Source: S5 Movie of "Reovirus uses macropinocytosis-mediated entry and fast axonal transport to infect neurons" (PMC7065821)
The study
The authors grow primary neurons from rat embryos, some in two-compartment microfluidic devices, and use fluorescent virions, live imaging and small-molecule inhibitors to study how reovirus enters neurons, moves in them and disassembles.

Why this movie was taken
Reovirus needs acid-activated proteases to uncoat, so the authors looked at virus and acidic organelles together. Dorsal root ganglion neurons were grown with cell bodies in one compartment and axons reaching the other through 450-µm microgrooves. Virions of strain T3SA+ labelled with Alexa Fluor 488 (green) were added to the axonal compartment only; LysoTracker Deep Red (red), added to both compartments for 20 min before imaging, marks acidic organelles. Overlap appears yellow. No inhibitor is mentioned. The view is part of a single groove, which may hold several axons; the cell-body compartment is to the left, the axonal compartment to the right. White circles are tracking marks the authors drew around selected puncta. Frames are about 0.26 s apart, for about 30 s. Scale bar 5 µm.

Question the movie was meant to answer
How do virus puncta and acidic organelles move in the axons, and to what extent do the two signals coincide?

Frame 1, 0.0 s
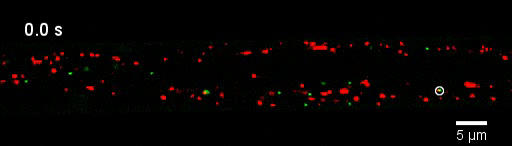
Sensory axons from dorsal root ganglion neurons run through this groove as long transport lines between the axon tips and the cell bodies. In axons generally, microtubules point their plus ends toward the tip, so dynein hauls endosomes toward the soma and kinesins carry organelles outward. Endosomes tend to acidify as they mature, and the proteases that strip reovirus's outer capsid work best in acid. The movie therefore asks whether virions ride in compartments that are already acidic or in ones that have not yet acidified.

At the start, LysoTracker-positive organelles are plentiful and line up mainly in two tracks along the groove, probably separate axons or bundles. Some signals are elongated and may be clustered organelles. Virus puncta are far fewer. Because virus was added only at the axonal end, those already within the groove have most likely been taken up and carried somaward, though one frame cannot show movement or prove internalization. Most, like the bright punctum in the close-up, have no detectable LysoTracker signal, consistent with a non-acidic or weakly acidic carrier. The circled punctum and one in the lower track do overlap LysoTracker; travelling together would be stronger evidence of a shared compartment, since neighbouring organelles can overlap at this resolution.

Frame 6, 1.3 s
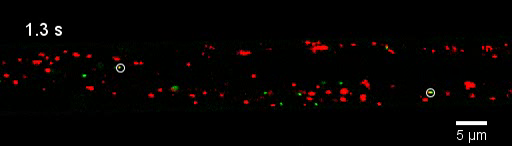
The axons are carrying about half of their virions rapidly toward the cell bodies, the direction dynein moves cargo in axons, which supports uptake at the axonal end. Several LysoTracker-negative puncta in both tracks travel about 5–7 µm in 1.3 s, or roughly 4–5 µm/s. That is fast for dynein-driven cargo: rabies virus averages about 0.9 µm/s in comparable sensory axons, pauses included (PMC4148448). Another virus punctum moves just over 1 µm, then nearly halts, perhaps through motor detachment or an obstacle. A few stay put, and nearer the soma one bright virion runs about 2 µm the other way, toward the axon tips, at 1.7 µm/s, so kinesin probably moves some virus carriers too.

Many small LysoTracker-positive organelles also move somaward, generally more slowly, while large clusters stay put. The circled punctum keeps both signals while moving somaward at about 1 µm/s, which strengthens the case for a shared acidic carrier. A second double-labelled punctum is now circled nearer the cell bodies. The other lower-track overlap was probably a chance crossing, because that virus ran on without most of its LysoTracker signal. Momentary overlap therefore overstates how many virions are in acidic compartments.

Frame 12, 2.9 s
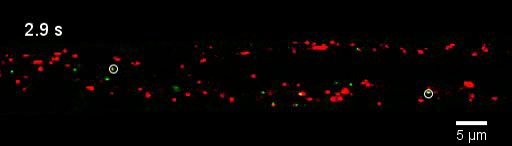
The axons keep carrying virions in both directions at close quarters. Near the circled punctum closer to the cell bodies, the LysoTracker-negative virion already moving tipward runs about 4 µm further as another passes it somaward at about 4 µm/s. Kinesin probably drives the tipward run. Of two virions above the lower cluster, at least one also shifts tipward, while several others linger or creep, suggesting stalled or competing motors.

Both circled virions keep their LysoTracker signal. The one nearer the soma slows almost to a halt and the other barely moves, so an acidic carrier need not move continuously. In the upper track, a virion travels somaward at about 3 µm/s with a dim LysoTracker signal just behind it, possibly one weakly acidic carrier whose signals were recorded slightly apart. In the lower track, an acidic organelle drifts onto a lingering virion. The new overlap is too brief to distinguish fusion from crossing.

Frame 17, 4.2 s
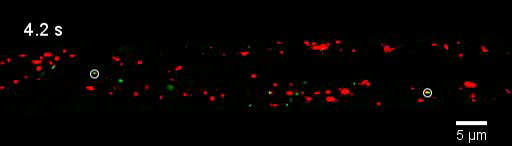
The axons are still moving virions and acidic organelles largely independently, and one apparent meeting is now settled. In the lower track, the LysoTracker-positive organelle that had drifted onto a lingering virion overlaps it for about a second, then continues somaward at roughly 1.6 µm/s while the virion barely moves. They were crossing, not fusing. A neighbouring virion that has crept tipward now overlaps LysoTracker, but that contact is too new to interpret.

Two virions lower in the same track resume somaward movement, one covering nearly 4 µm, so stalled cargo can re-engage its motors. In the upper track, a virion runs somaward at about 4 µm/s up to the stationary acidic cluster without slowing. The tipward virion continues at a slower pace.

The circled virion nearer the soma runs about 3 µm, mostly in the first 0.8 s, then pauses. Its LysoTracker signal becomes faint, leaving its acidity uncertain. The other circled virion stays almost still and double-labelled, the strongest case for a shared acidic compartment.

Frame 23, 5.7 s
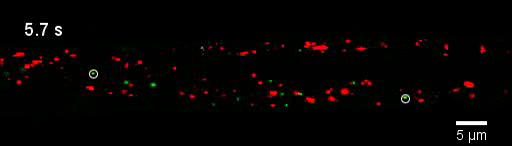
The axon has restarted the tip-side circled virion, which covers about 3.6 µm somaward after lingering, so dynein has probably regained control of its carrier. Its LysoTracker signal fades as it goes, leaving mainly virus label by 5.2–5.7 s. This weakens my strongest case for a shared acidic compartment. Neighbouring organelles stay bright, so general bleaching is unlikely; the carrier may be weakly acidic or shifting in focus, or a separate organelle may have accompanied it. The soma-side circled virion barely moves and remains mostly virus-labelled.

Other virions still run largely independently of acidic organelles. One passes the acidic group nearest the soma at about 5 µm/s without keeping LysoTracker. An upper-track virion runs somaward at 4–5 µm/s with intermittent LysoTracker, possibly a weakly acidic carrier. Between the tracks, one virion moves somaward at nearly 2 µm/s while its neighbour creeps tipward, then stops. The lower-track virion with the new overlap moves about 2.4 µm tipward by 5.2 s, passing a large acidic organelle that is heading somaward and keeping no lasting LysoTracker signal. It then turns and starts back, so its carrier probably has opposing motors whose balance can shift.

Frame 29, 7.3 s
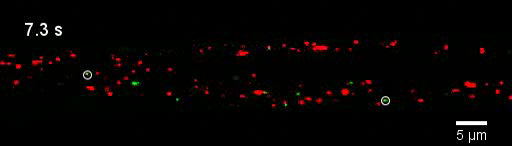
The axon's acidic organelles move past virions without carrying them off. A LysoTracker-positive organelle overlaps a lingering lower-track virion, then pulls away somaward at about 3.5 µm/s while the virion stays put. It then catches a second virion, the one that had just turned back from its tipward run. That virion had run about 2 µm somaward, touched another acidic organelle for roughly half a second, and slowed. The organelle overtakes it too, reaching the acidic organelle ahead. Crowding or shared microtubules probably produce these contacts; lasting fusion is not seen.

The tip-side circled virion continues somaward, rising from about 1.6 to 2.5 µm/s with mainly virus label, so its transport does not need a strongly acidic carrier. The soma-side one barely moves, then steps about 0.7 µm somaward. An upper-track virion also speeds up, from about 1.4 to nearly 5 µm/s, perhaps on escaping an obstacle near the acidic cluster.

Nearer the soma, one virion moving tipward at about 1.2 µm/s meets one moving somaward at nearly 2 µm/s. Their signals merge, but whether their carriers joined remains unresolved.

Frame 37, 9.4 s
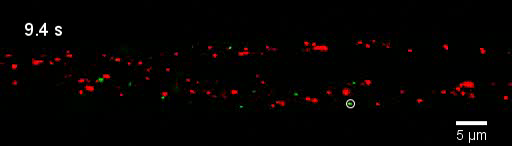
The axon separates the two virions whose signals had merged. By 7.6 s they are distinct again, one continuing somaward at about 2.7 µm/s and the other, dimmer, running on tipward for about 3 µm until it is lost near 8.6 s. This was another passing encounter, so opposing motors can work close together without lasting contact. The somaward virion then draws alongside acidic organelles nearer the soma, with one following just behind at similar speed, but the two signals stay largely separate.

The tip-side circled virion keeps moving somaward, averaging about 2.7 µm/s. It passes a stationary LysoTracker-positive organelle, overlapping it only briefly and leaving it behind. A lower-track virion restarts after a pause, at about 4 µm/s, while another creeps as its acidic neighbour pulls ahead.

The soma-side circled virion briefly regains LysoTracker signal, distinct from an acidic organelle following more than 1 µm behind, so its earlier fading did not show a lasting loss of acidity. Both signals then nearly vanish and tracking ends; the carrier probably left focus, and this is not evidence of uncoating.

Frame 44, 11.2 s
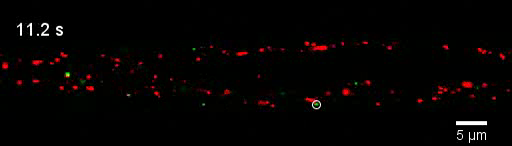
The axon is now moving most of its virions steadily toward the cell bodies: four, including the circled one, each cover about 5–6 µm at an average of 3 µm/s, and a fifth, dimmer one covers nearly 8 µm at about 4 µm/s. Dynein is probably in control of these carriers. A pause can end abruptly: a lower-track virion waits beside an acidic organelle for about half a second, then runs at nearly 4 µm/s. Others still stall. One between two acidic organelles stays put, and another slows and fades after about 2 µm.

The circled virion regains a clear LysoTracker signal at 9.9–10.4 s while well clear of stationary organelles, then becomes mainly virus-labelled again. This partly restores the case for a weakly acidic compartment, near the detection limit or drifting in focus. Its overlap at 11.2 s comes as it reaches a stationary acidic pair.

Nearer the soma, the acidic organelle that followed the bright virion drops more than 3 µm behind, so those two travel separately. A smaller LysoTracker signal, though, overlaps this virion on and off from 9.9 to 11.2 s as it runs about 4 µm. It could mark a weakly acidic carrier or a small neighbour on the same microtubule.

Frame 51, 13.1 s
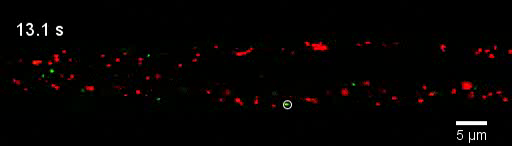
The axon moves its virions at individual speeds, even over shared stretches of groove, so each carrier's motors probably engage and disengage independently. Nearest the soma, the bright virion slows from about 2.5 to under 1 µm/s, and its small LysoTracker companion separates by about 0.7 µm at 11.7 s, leaving at most a faint signal. A dimmer virion comes from behind at 3–4 µm/s, overtakes it and continues somaward. In the lower track, one virion pauses briefly, then runs at 4–5 µm/s; an upper-track virion runs at about 5 µm/s, then nearly stops. The virion between two acidic organelles still barely moves.

The circled virion keeps moving somaward at about 2.5 µm/s. It passes the stationary acidic pair and looks mainly virus-labelled, so their overlap was a passing contact. An acidic organelle leaves that pair ahead of it and outruns it at nearly 5 µm/s. From 12.5 to 13.1 s, the virion again carries LysoTracker, well clear of the pair, further favouring a weakly acidic carrier whose signal hovers near detection.

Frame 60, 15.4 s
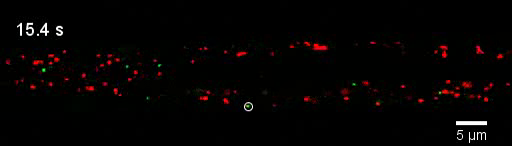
The axons keep virus and acidic organelles on shared routes without visibly locking them together. The circled virion averages about 2.7 µm/s somaward in uneven steps. Its strong LysoTracker overlap at 13.8–14.1 s comes as it passes a small, nearly stationary acidic organelle, which remains behind by 14.6 s. That peak therefore adds no support for an acidic carrier. A weaker LysoTracker signal does stay with the virion until about 15.1 s, clear of the organelle, as in its earlier runs.

Toward the axon tips, a virion skirts the large acidic cluster at 2–3 µm/s. An acidic organelle emerges alongside it, but falls about 1 µm behind by 15.1 s, so two neighbouring carriers are likelier than one compartment. In the upper track, an acidic organelle without detectable virus runs somaward at about 3.3 µm/s, showing that fast transport needs no virus.

Nearer the soma, the bright virion creeps at roughly 0.5 µm/s, while the lower-track virion between two acidic organelles stays put, perhaps tethered or lacking engaged motors.

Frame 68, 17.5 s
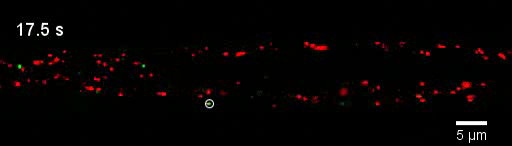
The axon accelerates the circled virion: it runs somaward at about 2 µm/s, then reaches roughly 4 µm/s, covering more than 6 µm in all. LysoTracker signal travels with it, first along its soma-facing edge and then largely overlapping it by 17.2–17.5 s. Much of this co-travel occurs clear of other organelles, strengthening the case for a shared, perhaps weakly acidic, carrier; a tightly attached neighbour remains possible. Dynein is probably working with less resistance.

Ahead of it, a bright LysoTracker-positive organelle without detectable virus moves somaward at about 3.3 µm/s, so the two cargo types again use similar speeds separately. Toward the axon tips, the virion that emerged beside the large cluster slows to about 1 µm/s. It stays within about 1 µm of acidic organelles, but these change from one to another, which suggests serial contacts in a crowded stretch.

Nearer the soma, the bright virion escapes its creep and averages about 2 µm/s in bursts, while another runs about 2.5 µm and then almost stops beside no obvious obstacle. The lower-track virion between acidic organelles stays put and fades without gaining LysoTracker, more likely leaving focus than uncoating.

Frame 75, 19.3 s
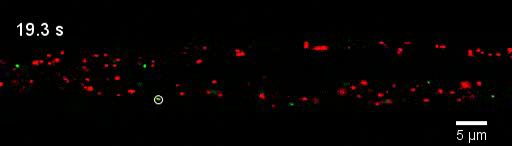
The axon keeps the circled virion in a fast, sustained run toward the cell bodies: it covers about 8 µm, starting near 6 µm/s and easing to about 3.5 µm/s. It gains on the acidic organelle ahead, which moves at about 2.7 µm/s, so their transport remains independent. Virus and LysoTracker signals dim together around 18.0–18.3 s, probably through focus. The virus label returns first, at 18.5 s, almost without LysoTracker; LysoTracker is back by 18.8 s and overlaps it in a stretch free of other organelles. This renewed co-travel is good evidence for a shared acidic carrier, though the delay hints that the LysoTracker signal can vary independently.

Acidity is not what makes a carrier fast, though. A lower-track virion without lasting LysoTracker signal also averages about 4.5 µm/s somaward. Two more virions appear nearer the axon tips, running somaward at roughly 3.5 and 5.5 µm/s, so supply from that side continues.

Nearest the soma, one bright virion moves about 1 µm somaward, then slips back nearly as far, suggesting opposing motors on its carrier. The other stays put.

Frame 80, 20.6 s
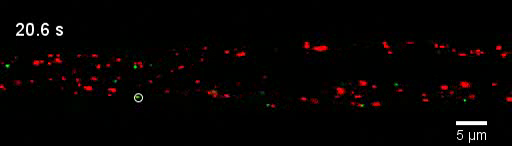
The axon still carries the circled virion and its LysoTracker signal somaward as a pair, now easing to a fairly even 2.4 µm/s over about 3 µm. The two signals stay overlapped in a stretch free of other organelles, apart from a weakening of LysoTracker around 19.8 s. This extends the case for a shared acidic carrier. The acidic organelle roughly 4 µm ahead now moves at nearly the same speed, so the virion hardly gains on it.

Nearby virions contact acidic organelles without such pairing. A dim one slows from about 5 to 2 µm/s while passing a stationary acidic organelle, without clearly acquiring its signal. The bright virion above creeps somaward at roughly 1 µm/s while an acidic organelle closes in behind, but they remain distinguishable. In the lower track, a virion overlaps an acidic organelle around 20.4 s, then pulls ahead. Behind the circled virion, a dim virus signal stays put between two acidic organelles, which close in on it until LysoTracker covers it from about 19.9 s; fusion and tight contact would look the same here.

The virion nearest the soma, still until about 20 s, restarts somaward at nearly 2 µm/s, probably as dynein re-engages.

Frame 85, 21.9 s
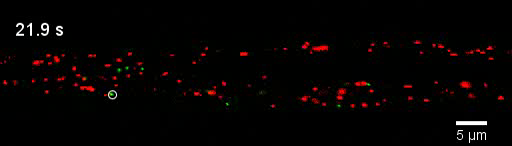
The axon keeps the circled virion moving somaward without a stop, but its drive weakens: it covers about 4 µm, easing from roughly 4 to just over 2 µm/s. Its LysoTracker signal drops to a trace from 20.9 s, with only a faint flicker at 21.1 s, while the virus label stays bright. Focus drift explains that poorly, so either the carrier's acidity has fallen or an accompanying organelle has separated. The acidic organelle it had been following keeps a lead of about 3.5 µm. A smaller one ahead slips back about 0.6 µm, hesitates, then moves somaward at about 2 µm/s, so the virion closes on it from nearly 5 to about 1 µm.

Nearby, one virion overlaps an acidic organelle for about half a second, then jumps ahead at nearly 5 µm/s without it, another passing contact. It joins the creeping bright virion, which then speeds up to about 4 µm/s, while a third follows. A lower-track virion leaves a stationary acidic organelle far behind, running steadily at 5 µm/s without detectable LysoTracker. A dim virion, moving at nearly 4 µm/s, has just caught an acidic organelle, too recently to interpret. The virion nearest the soma leaves the view somaward.

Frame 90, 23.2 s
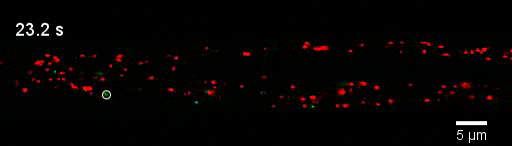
The axon abruptly halts the circled virion: it advances about 0.7 µm in the first quarter second, then barely moves, so its fast run has given way to a pause, probably through motor detachment or an obstacle. It remains mainly virus-labelled while paused, so its carrier shows no clear acidity here.

Other virions continue, so the stall is local. Toward the axon tips, one crosses two acidic organelles in succession at nearly 3 µm/s. Overlap with each is brief, with virus label separating between them and then ahead, while the larger organelle stays put: two passing contacts, no capture. A virus-free acidic organelle behind runs somaward at about 4 µm/s.

Nearer the soma, a dim virion stays overlapped with LysoTracker for about 0.8 s, then speeds up to 4–5 µm/s mainly virus-labelled, favouring a temporary association or a weakly acidic carrier. Of three clustered virions, the leader runs ahead at over 4 µm/s, then dims and is lost among acidic organelles by 23.2 s, probably leaving focus, while the trailing two blur together, unresolved. Two lower-track virions average 3–4 µm/s without lasting LysoTracker.

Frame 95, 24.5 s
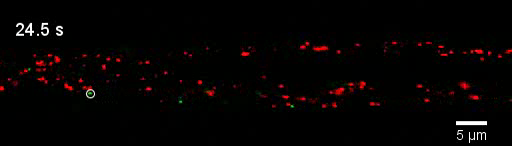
The axon re-engages the circled virion's transport, so its halt was only a pause: from under 1 µm/s it settles near 2 µm/s, then makes a step at about 3 µm/s somaward, covering roughly 2.5 µm in all. It brightens while still showing no clear LysoTracker signal, which focus drift explains poorly. A lasting, strongly acidic carrier is therefore unlikely; an accompanying acidic organelle may have separated, or carrier acidity may fluctuate.

Nearer the soma, the blurred trailing pair resolves into two closely spaced virions at 23.8 s. One overlaps LysoTracker for about half a second, then both fade, probably leaving focus, so a shared compartment cannot be established. Further somaward, the dim virion that had overlapped LysoTracker at 21.9–22.7 s threads the acidic organelles at about 4 µm/s without regaining it for long, then slows.

Motor engagement still differs between carriers. One lower-track virion jumps about 1.5 µm within a quarter second, then soon stops, while another eases from nearly 4 to about 2 µm/s, both mainly virus-labelled.

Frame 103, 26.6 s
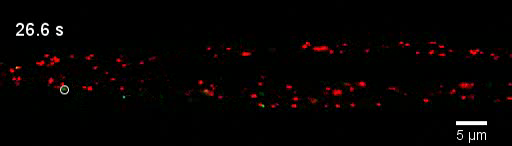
The axon keeps the circled virion moving somaward in uneven steps: about 4 µm at an average of 2 µm/s, alternating between roughly 3 and under 1 µm/s. Its carrier probably meets resistance or loses motor engagement briefly, without stalling. A faint LysoTracker signal reappears within it around 25.6–26.1 s, separate from the acidic organelles behind and ahead, then weakens. This partly restores the case for a weakly acidic carrier, although the virus label is dim too and focus may contribute.

In the lower track, the virion that had stopped restarts and runs about 9 µm somaward at over 4 µm/s with no detectable LysoTracker, again separating speed from acidity. Another, nearer the axon tips, speeds up from about 2 to 3 µm/s with only momentary overlap.

Nearest the soma, the dim virion that had threaded the acidic organelles creeps at under 1 µm/s and overlaps LysoTracker only at the end, too recently to interpret. Behind the circled virion, the dim virus signal first covered by LysoTracker at about 19.9 s still stays against its stationary acidic organelle, far longer than any passing contact; a shared compartment is possible, but two stationary neighbours would look the same.

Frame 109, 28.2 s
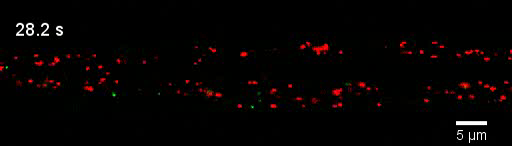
The axon's acidic organelles again move away from virions they overlapped, so contact alone does not show a shared compartment. The virion nearest the soma creeps at about 1 µm/s and overlaps LysoTracker until roughly 27.1 s; the acidic organelles then pull ahead, leaving it distinct by nearly 1 µm at 28.2 s. In the lower track, a virion advances about 1.5 µm and stops; an acidic organelle beside it moves off somaward at about 2 µm/s without it.

Virion transport remains stop-and-go. The virion that had just run 9 µm creeps less than 0.5 µm for over a second, then jumps about 1 µm within a quarter second, probably as dynein re-engages. Another moves behind it at about 2 µm/s. Neither shows detectable LysoTracker.

Tracking of the circled virion ends as it enters crowded acidic organelles. A faint virus signal, probably the same carrier, overlaps LysoTracker around 27.1–27.4 s and then fades, so its final acidity stays unresolved, and fading is no proof of uncoating.

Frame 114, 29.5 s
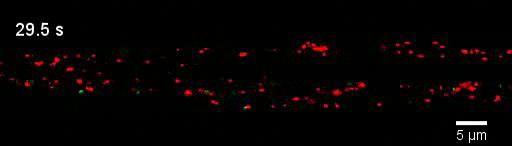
The axon sets one stalled virion moving again just as an acidic organelle reaches it. In the lower track, the virion stays put until about 29.0 s while the organelle closes in from the tip side; the two then shift roughly 1 µm somaward together, with virus leading. Shared motors, a push or coincidence could explain this, and half a second cannot separate a shared compartment from adjacent carriers.

The opposite also happens: a bright acidic organelle passes straight through the stationary, dim virus signal at about 3.7 µm/s, leaving it and a fainter LysoTracker signal behind. That residual pair remains the more persistent overlap.

Dynein-type traffic continues without strong acidity. The virion now nearest the soma runs about 5 µm at 4 µm/s, mainly virus-labelled, while the one behind speeds up from roughly 1.5 to 3 µm/s or more. Toward the axon tips, another virion emerges from an acidic cluster without evident LysoTracker. By the end, virions still move mostly somaward, and most overlaps have proved transient.

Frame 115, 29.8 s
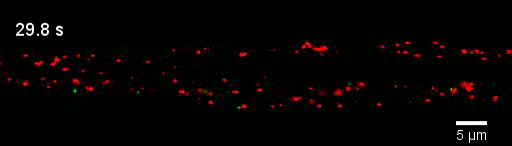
The axon is pulling apart the pair that had just started moving together in the lower track, which favours adjacent carriers over a shared compartment. The virion advances about 1 µm somaward in a quarter second, roughly 4 µm/s, while the acidic organelle behind it covers only about 0.6 µm, so their spacing roughly doubles to nearly 1 µm. Their near-simultaneous start could still reflect a push or shared track, but not a lasting bond.

Motor engagement still differs between virions: the one nearest the soma keeps running at about 4 µm/s, mainly virus-labelled, while the one behind it, which had just sped up, stops. The acidic organelle that had passed through the dim stationary virus signal continues somaward at about 4 µm/s, and the residual dim overlap stays in place, still compatible with either one acidic compartment or two neighbours. The movie thus ends with mostly somaward transport, in which most virions show no lasting LysoTracker signal and fast movement does not depend on strong acidity.

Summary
Sensory axons carry virions and acidic organelles along shared routes, probably microtubules, with mostly independent motor control. Virus was added only at the axonal end, so the mainly somaward traffic fits uptake there followed by dynein-driven transport, although the motors were not identified. Of 31 virus tracks long enough to judge, 26 moved more than 2 µm somaward and one moved that far tipward. Virions ran somaward at up to 4–5 µm/s from the first seconds, while others crept or paused. One ran tipward from the start until about 8.6 s, and another crept tipward, then turned back at 5.2 s. Small acidic organelles also moved mostly somaward, some equally fast, while large acidic clusters stayed put.

The long-tracked virion lingered until about 4 s, then travelled roughly 50 µm somaward by 23.2 s. It reached nearly 6 µm/s around 17.7 s, paused near 23 s, restarted, and was lost among acidic organelles after about 27 s. It was clearly double-labelled until about 4.7 s; afterwards its LysoTracker signal came and went. Most other overlaps were passing contacts lasting a second or so. Neither fusion nor uncoating was demonstrated.

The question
The movie answers the movement part clearly and the overlap part partly. Both cargoes move mainly toward the cell bodies in stop-and-go runs at overlapping speeds, with many acidic organelles stationary. Most moving virions show no lasting LysoTracker signal, so strong acidity is not needed for transport (19.3 s, 21.9 s, 26.6 s). Uncircled virions, leaving out the one dim stationary signal, overlapped LysoTracker in about 20% of sightings. Chance alone accounts for most of this: the same positions compared with LysoTracker from other times gave about 15% (range 12–21%). Individual overlaps usually separate (4.2, 7.3, 28.2, 29.8 s).

A minority may occupy weakly acidic carriers. The circled virions overlapped in about 57% of sightings against roughly 10% by chance, and the long-tracked one co-travelled with LysoTracker at 17.2–17.5 s and 18.8–20.6 s, but was mainly virus-labelled from about 21 s. The authors chose those virions, so they do not give a population rate. For contrast, about 76% of rabies virus puncta overlapped LysoTracker in similar sensory axons (PMC4148448). In the companion movie of a sensory-neuron soma, many reovirus puncta do overlap it, so acidification probably comes mostly later. Resolution, focus and a single groove still limit proof of any shared compartment.

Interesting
1. The tracked virion's LysoTracker signal flickers in transit, and drops from about 21 s while the virus label stays bright. Its carrier could be weakly acidic, fluctuate in pH or briefly accompany an acidic organelle. The drop is well supported; the cause is not, and focus drift fits only some changes. Virions carrying a pH-sensitive and a pH-insensitive dye, imaged with Rab5, Rab7 or LAMP1 markers, would separate these.

2. Virions stall, restart within a quarter second and occasionally reverse while neighbours continue. This suggests motor control on each carrier, with kinesin perhaps opposing dynein. The motion is well supported, including one full reversal by a single virion (4.2–6.5 s); the mechanism is a guess. Acute dynein or kinesin inhibition with microtubule imaging would test it.

3. Moving virions pass stationary acidic clusters without evident capture, and one stayed close to a succession of acidic organelles from about 14 to 21 s before pulling clear. Yet one dim virus signal, beside acidic organelles from 18.5 s, overlaps LysoTracker from about 19.9 s to the end. Carriers may differ in fusion competence, or the pair may be neighbours. Passage is fairly certain; a shared compartment is not. Super-resolution or correlative electron microscopy and a content-mixing assay could decide.

